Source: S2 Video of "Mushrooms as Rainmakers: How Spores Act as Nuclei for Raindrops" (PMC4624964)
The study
The authors collect basidiospores from fresh wild fruit bodies and use environmental scanning electron microscopy (ESEM) to examine how airborne-type spores behave as the humidity around them is changed. They compare spores of gilled and poroid mushrooms with those of a puffball and an earth-star.

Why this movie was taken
It shows spores of the mushroom Russula pulchra, shed naturally onto an aluminium stub and left uncoated and chemically untreated. The stub sits on a cooling stage at 3 °C, and relative humidity is set through the water vapour pressure in the chamber; the caption gives 102% RH. The printed pressure is 747.9 Pa in the first frame and 773.3 Pa in the last. Single greyscale secondary-electron view, no fluorescent markers; magnification 5680x, scale bar 10 µm. The file has 72 frames but only about 8 distinct images; the time interval is not stated. No structures are labelled in the frames.

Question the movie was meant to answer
What, if anything, happens at the surface of these discharged spores as the humidity is changed, and where on the spore?

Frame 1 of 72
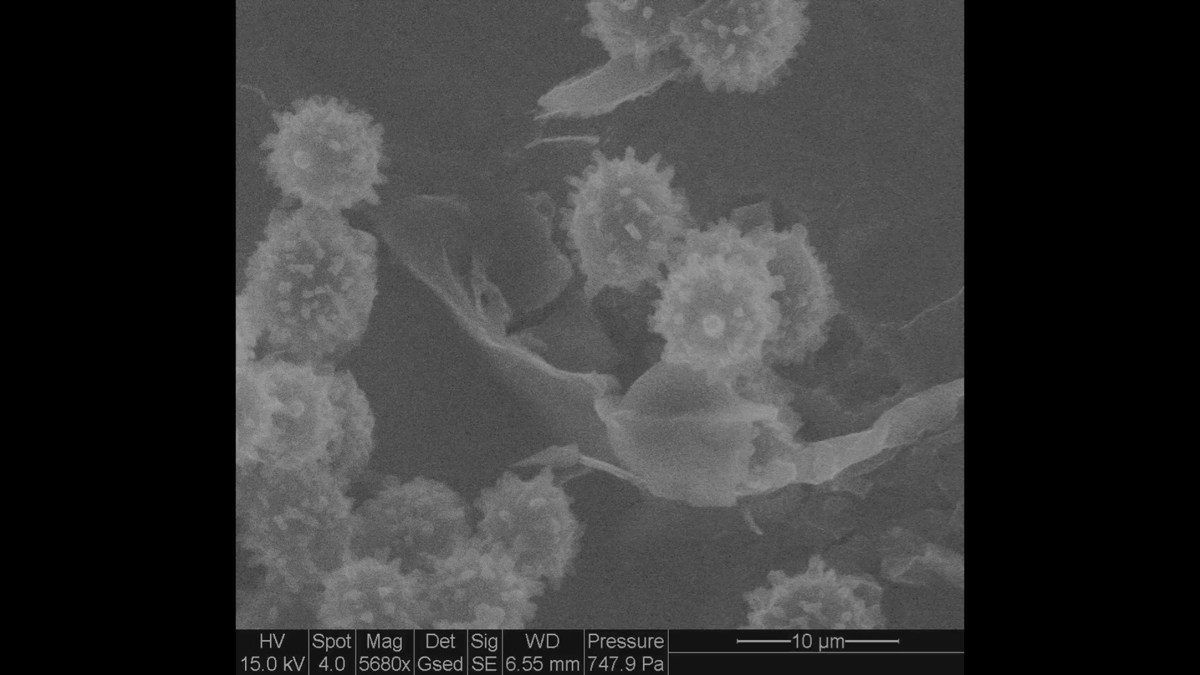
These are basidiospores of *Russula*, each a single cell about 8 µm across inside a wall studded with blunt spines and warts. In living mushrooms of this type, a spore is launched from its basidium by surface tension: Buller's drop condenses at the hilar appendix, the small peg near the attachment point, and merges with a film on the adjacent spore face. In other species the surface of discharged spores still yields hygroscopic compounds, mainly mannitol and glycerol (PMC2612744), so humid air could make water condense again near the same site. The experiment tests this by raising vapour pressure around already discharged spores.

At 3 °C water saturates near 758 Pa, so the printed 747.9 Pa means roughly 99% RH, just short of saturation. The spores are rounded rather than collapsed, their spines stand clear of any obvious liquid, and no distinct drop is visible. The central spore carries one round knob, about 1.2 µm across and twice as wide as the spines near it. The spore at the end of the neighbouring chain carries a similar single knob, so these are probably hilar appendices seen end-on rather than oversized spines. Below the central spore, a smooth dome sits within folded, sheet-like material, probably collapsed fungal tissue or dried residue; a single frame cannot exclude liquid there. The surfaces look poised for condensation, with none clearly under way on the spores.

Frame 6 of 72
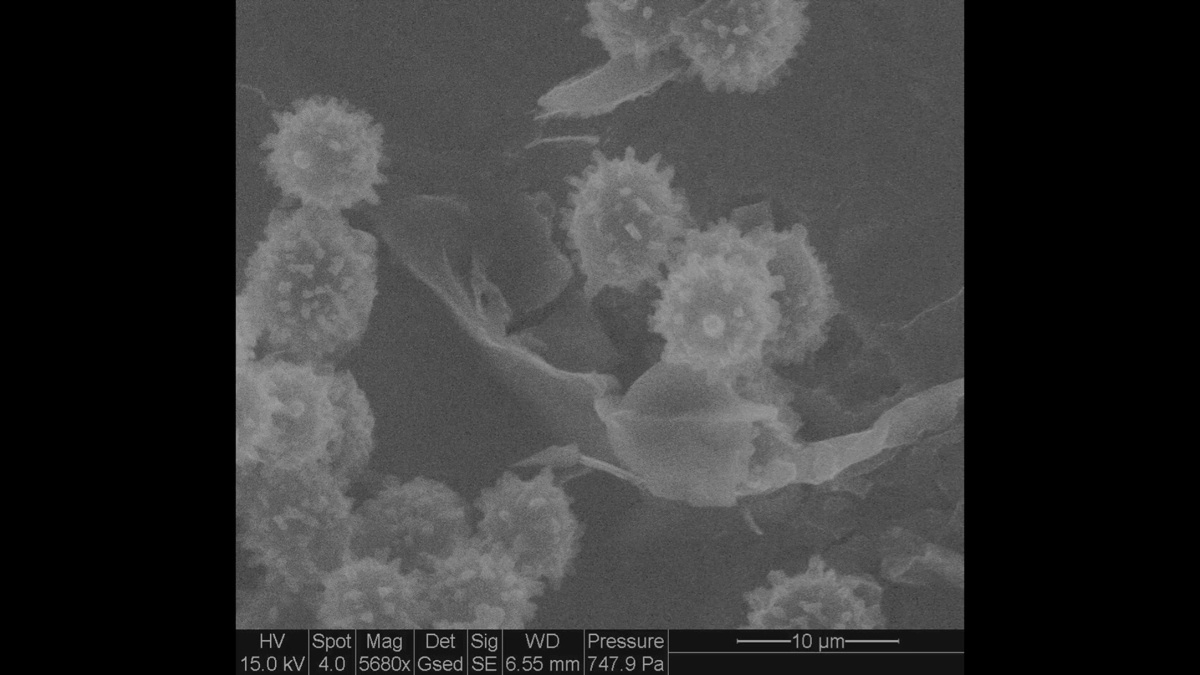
The spores have not visibly responded: their spines, the round knob on the central spore and the smooth dome below it all look the same, and the chamber is still at 747.9 Pa, just below saturation over pure water. No drop or film has appeared on any spore or in the crevices where neighbours touch.

This says nothing about how stable the dry-looking state is, because even the image grain repeats that of the first frame: this is the same exposure, held, rather than a later moment. Solutes left on a spore could in principle draw water even below 100% RH, but any film they hold here is too thin or too well hidden to make out. The frame therefore serves as the baseline against which condensation at higher vapour pressure can be judged.

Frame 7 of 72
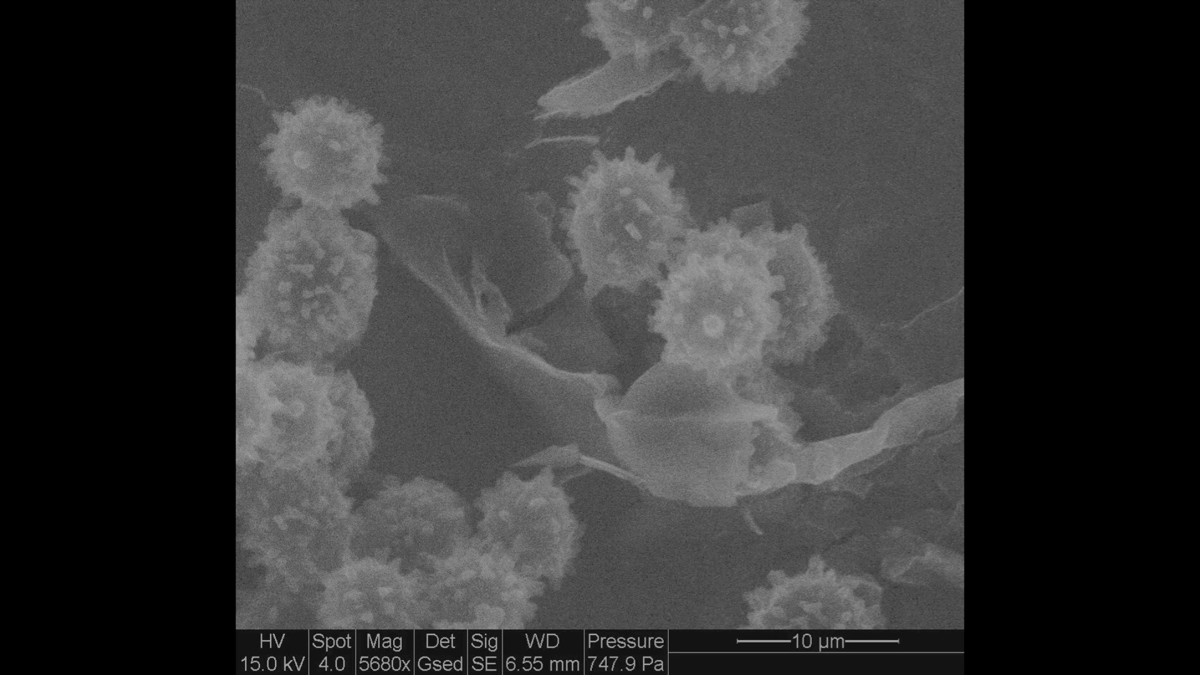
The spores still show no response: their spines, the gaps between touching neighbours and the round knob on the central spore are unchanged, and the chamber remains at 747.9 Pa, about 99% RH over pure water at 3 °C. No drop has formed at any spore surface, and the folded sheets between the spores have neither swelled nor flattened. This is most likely the same exposure repeated, so it adds no evidence about how long the spores stay in this state. Whether any hygroscopic residue is present, and whether it sits at the hilar appendix, can only be tested once the vapour pressure rises.

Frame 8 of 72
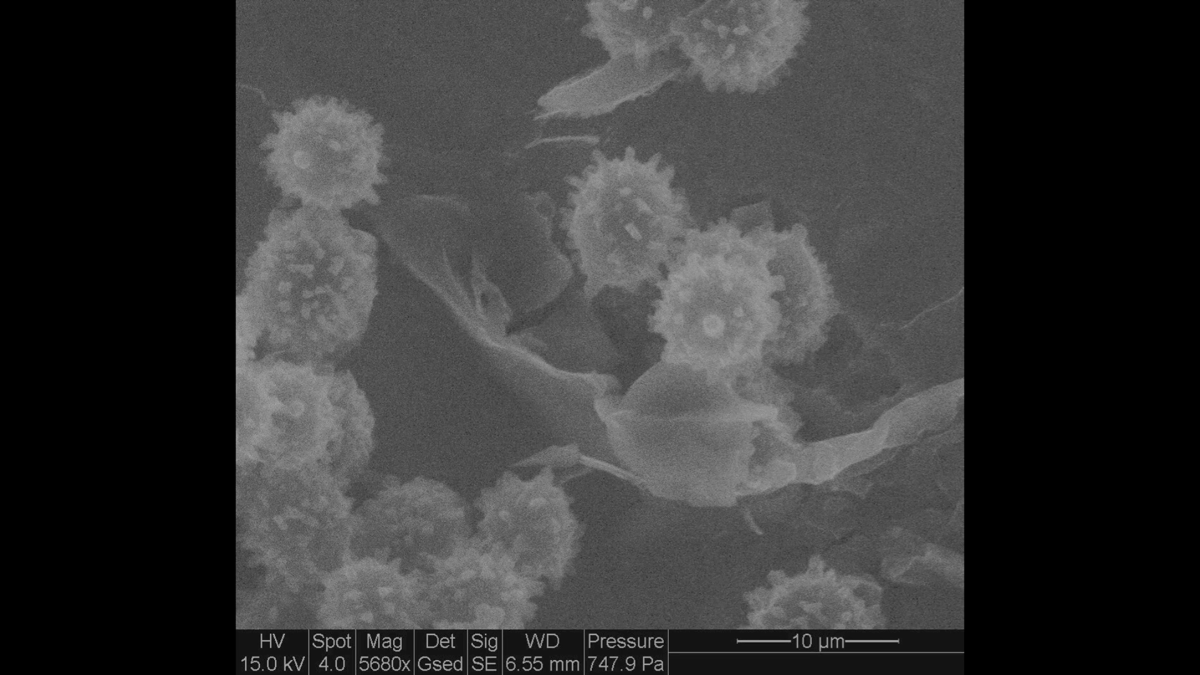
The spores have still not taken up visible water: the spines on the central spore and its partly hidden neighbour keep the same outlines, the round knob has not widened, and the crevice between the two has not filled. With the chamber still at 747.9 Pa, slightly below saturation over pure water, there is no net drive for pure water to condense on a clean wall. Only solutes or very narrow gaps could hold liquid here, and none is resolved. This is probably the same exposure again, so it does not show that the spores resist wetting over time.

The material below the central spore carries a sharp crease and a ragged side edge, which a free liquid surface would not hold. That part is therefore more likely a solid sheet, perhaps collapsed fungal tissue, although liquid under or behind it remains possible.

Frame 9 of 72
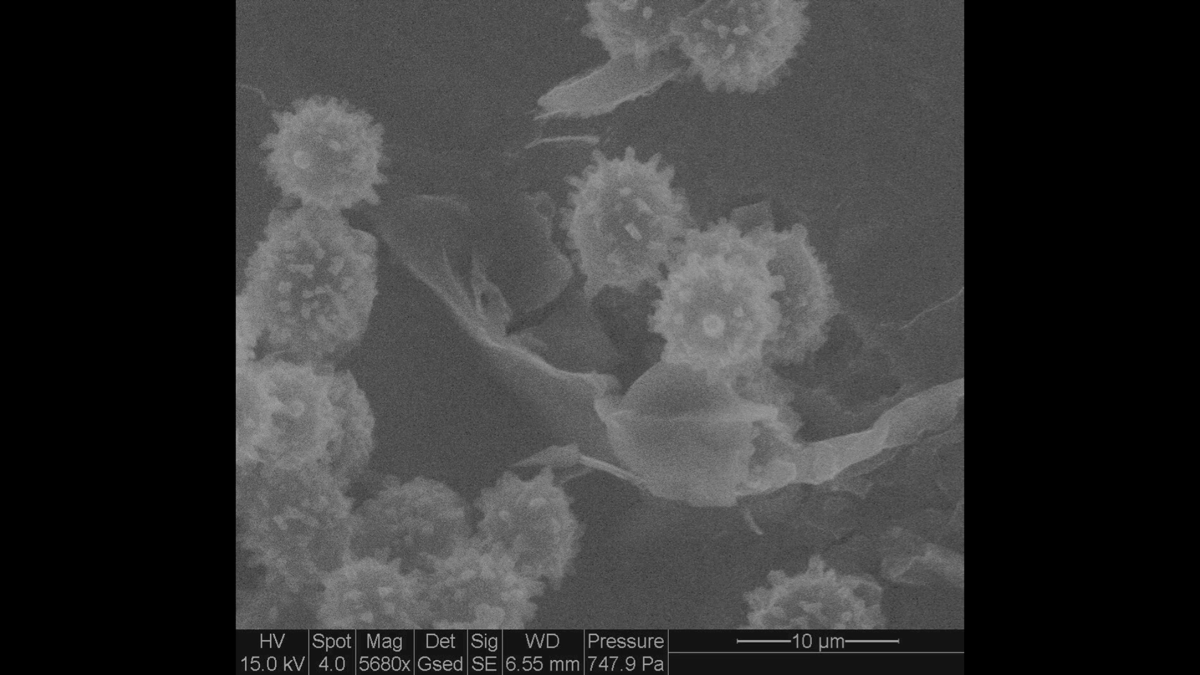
The spores remain in the same apparently dry state: at 747.9 Pa, just under saturation, no wall, spine base or contact between neighbours has gained visible liquid. The folded sheet and the ribbon running from it keep their creases and torn edges, so this material has not visibly softened or swelled either. As before, this is probably the same exposure repeated and cannot show that the spores resist wetting over time.

One baseline detail matters for later. The spore at the lower edge of the field carries a thin web or ridge bridging some of its outer spines. *Russula* spores often have ridges joining their warts, so this is probably wall ornament, although a trapped film or a scrap of tissue could look similar. Because it is already there below saturation, it should not be counted as new condensation when the vapour pressure rises.

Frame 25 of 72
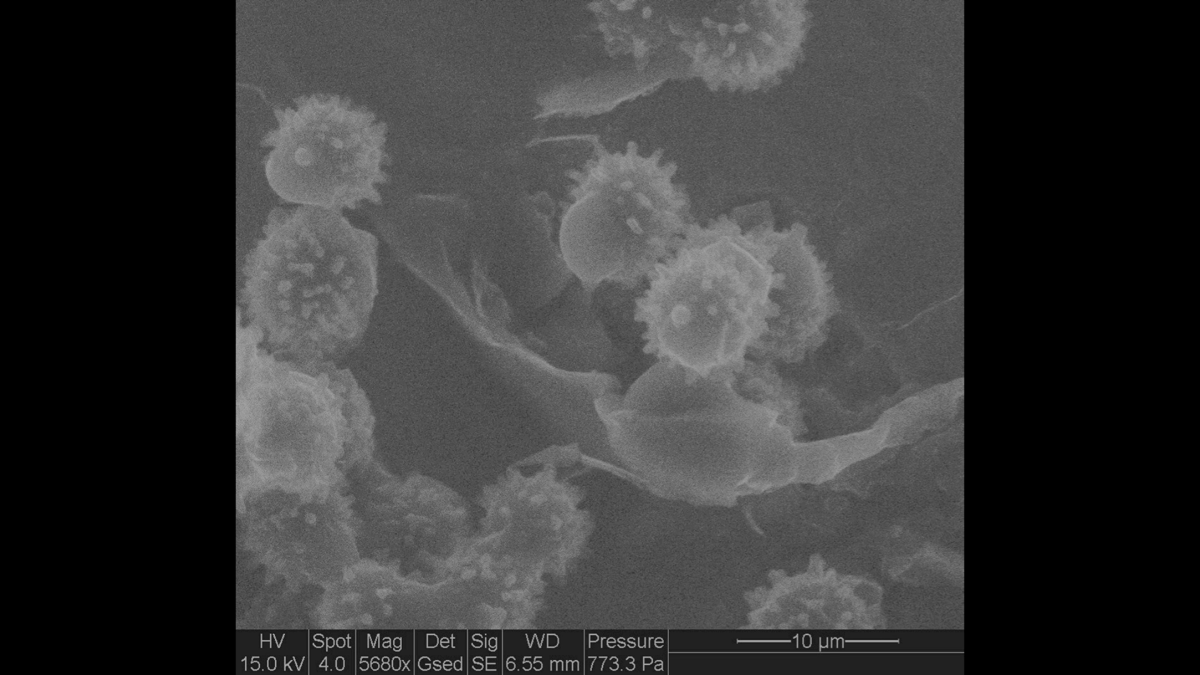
Water has now condensed on the spores: the chamber has passed saturation, and 773.3 Pa is about 102% RH at 3 °C. The spore at the end of the chain and the one next to the central pair each carry a single smooth bulge, about 5 µm wide along the wall, burying spines on one side while the opposite spines stay clear. A smooth cap covers a spore lower in the chain. The central spore has a smooth, bright-rimmed patch about 4 µm wide on its face, and a sharp-edged film spans its far flank, where it meets its half-hidden neighbour.

The site fits launch anatomy. On both the end spore and the central spore, the bulge or patch lies directly beside the single large knob, which itself stands clear. That is where water should gather if the knob is the hilar appendix: in other mushrooms, hygroscopic sugars and mannitol lie at the appendix and in the shallow dent on the face beside it (PMC5267591). The solute itself is not shown here.

The neighbouring metal shows no drops, so condensation favours the spores. The central spore's knob has moved about 2 µm across its face without swelling, so that spore has rolled, probably under capillary pull from its contacts; most others moved less than 0.5 µm. Curved menisci now bridge the lower cluster, and the torn gap beside the folded sheet has filled smoothly, probably with water. The onset fell between exposures, so growth speed is unknown.

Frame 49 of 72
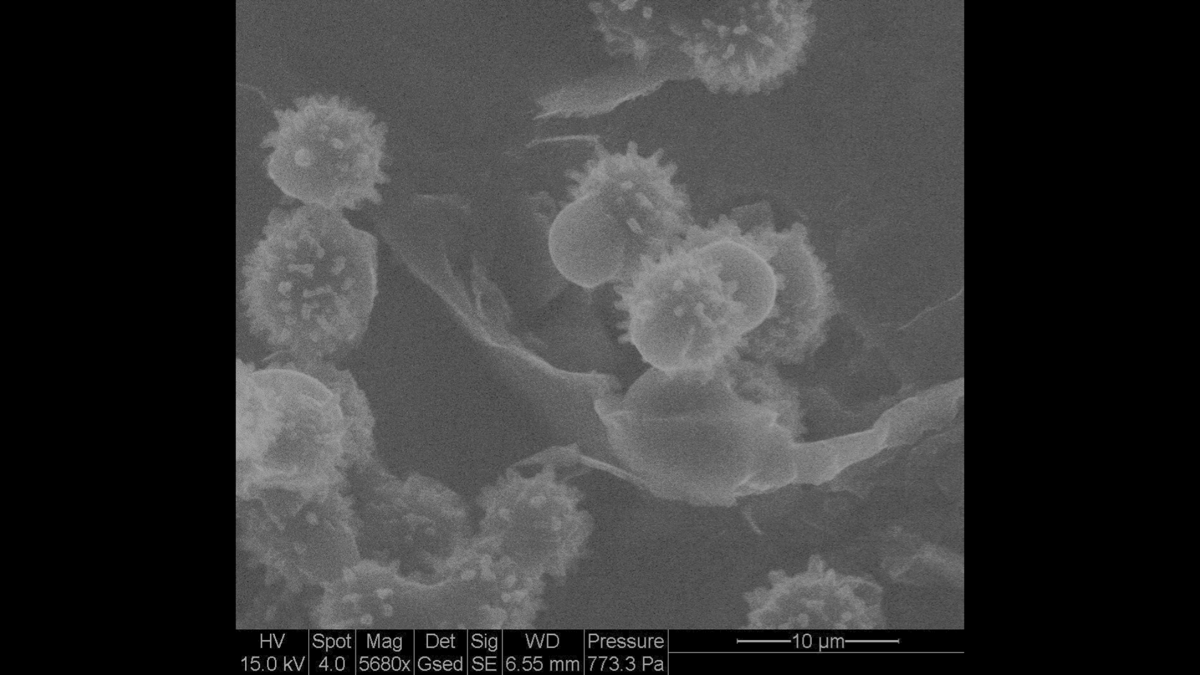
The spores are redistributing as well as gathering water, although the pressure has held at 773.3 Pa, about 102% RH. On the spore next to the central pair, the bulge has pushed about 0.7 µm further out and rounded into a drop nearly 6 µm across, while its footprint on the wall has hardly widened. It grows outward instead of spreading, probably because the surrounding spiny wall resists wetting. The film at the central spore's far flank has swollen into a projecting drop. Central-spore spines lie in front of it and the hidden neighbour behind, so it could belong to either spore or sit in their contact.

The central spore has turned again: its small spines and the ridge beside its smooth patch moved about 2 µm together. The knob has been carried toward the spore's edge, and the patch has travelled with it. The patch therefore sits on this spore's own wall, close to the knob, which still fits a hilar appendix with its adjacent face. The drop on the far flank is a second site, probably favoured by the crevice.

Uptake is uneven. The cap in the chain has become a clearer dome, but the end spore's bulge has drawn back by up to 0.4 µm, uncovering a gap above the spore it touches. Its water may have drained into that contact or evaporated; the frames cannot tell. The metal still shows no drops.

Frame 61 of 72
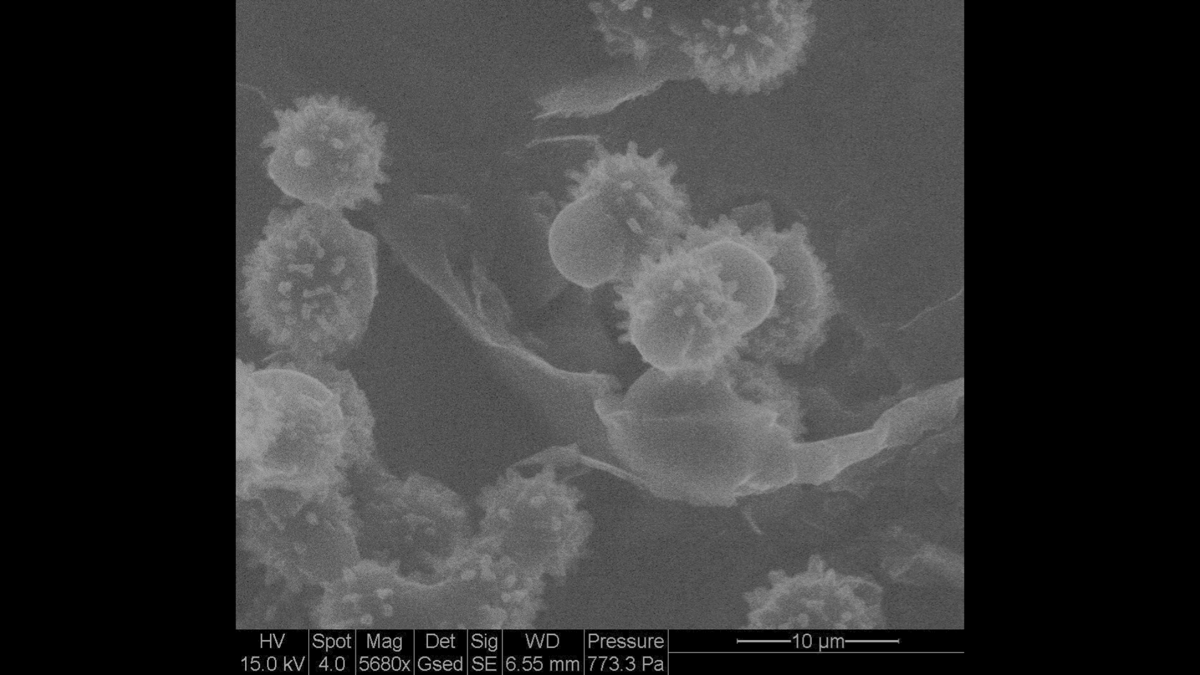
The spores show no further response: the drop on the spore next to the central pair is still nearly 6 µm across, the drop between the central spore and its half-hidden neighbour and the smooth patch beside the knob keep their outlines, and the menisci in the lower cluster have not moved. Pressure is still 773.3 Pa. The image grain repeats too, so this is the same exposure held, and the unchanged drops should not be read as having reached equilibrium. At a true 2% supersaturation, drops this large should keep growing, because neither surface curvature nor dissolved sugars would hold them at a fixed size, although the humidity right at the spores may differ from the nominal value.

The spore at the lower edge still has its thin web between outer spines and no obvious drop. The web's persistence from below to above saturation fits wall ornament, without excluding a scrap of tissue. It also shows that, on the faces we can see, condensation remains uneven among spores.

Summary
Discharged *Russula* spores act as condensation sites when the surrounding air becomes supersaturated. The movie holds just three separate exposures. In the first (frames 1–24), at 747.9 Pa (about 99% RH at 3 °C), spines stand clear and no drop is visible. In the second (from frame 25), at 773.3 Pa (about 102% RH), smooth bulges about 5 µm wide cover part of several spores, and menisci bridge the lower cluster. In the third (from frame 49, same pressure), one bulge has pushed about 0.7 µm further out into a drop nearly 6 µm across, and a second drop projects between the central spore and its neighbour, while the bulge on the chain's end spore has receded. Frame 61 repeats the third exposure.

Known discharge biology suggests the mechanism: mannitol and other solutes remain on discharged spores (PMC2612744) and are localized at the hilar appendix and the face beside it (PMC5267591), so they can attract water again, which the spiny wall probably keeps from spreading. The solutes are inferred. The frame interval is unknown, so no growth rate can be given.

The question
The movie clearly shows that water condenses on spores once humidity passes saturation, in restricted patches on one side of a spore, while other spines and the surrounding metal stay visibly bare. It also hints at where. Two spores show a single knob about 1.2 µm across, twice the width of the spines, and on both the first smooth water lies directly beside it. In the companion recording of *R. aeruginea* (S1), a single drop also rises on the face beside such a knob and grows larger than the spore. The knob is therefore probably the hilar appendix, and the favoured site the adjacent face. This is not proven: the structures are unlabelled, and contacts between spores also collect water. The movie neither identifies the solute nor tests reversibility, and it includes no non-ballistic spore for comparison.

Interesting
1. The central spore has two wet areas: a patch beside its knob, which travels with the spore as it turns, and a drop on the far flank against its neighbour. The first probably marks the face next to the hilar appendix; the second may be water held in the contact or the neighbour's own drop. Confidence is moderate for the first, low for the second. Imaging isolated spores of known orientation, before and after rinsing, would test this.

2. Spores differ in uptake, and not all gain steadily. The end spore's bulge recedes by up to 0.4 µm at constant pressure while a nearby drop grows, and the lower-edge spore shows none. The end spore touches its neighbour, so its water may have drained into the contact; evaporation or differences in solute load are alternatives. Well-separated spores in timed, multi-angle humidity ramps would help.

3. The central spore rolls by about 2 µm between successive exposures as liquid appears, while most neighbours shift less than 0.5 µm. Capillary forces at its contacts probably turn it, and might glue spores together after drying, affecting dispersal. Movement is well supported, the cause moderately. Wet–dry cycles with adhesion measurements, plus beam-off controls, would test this.

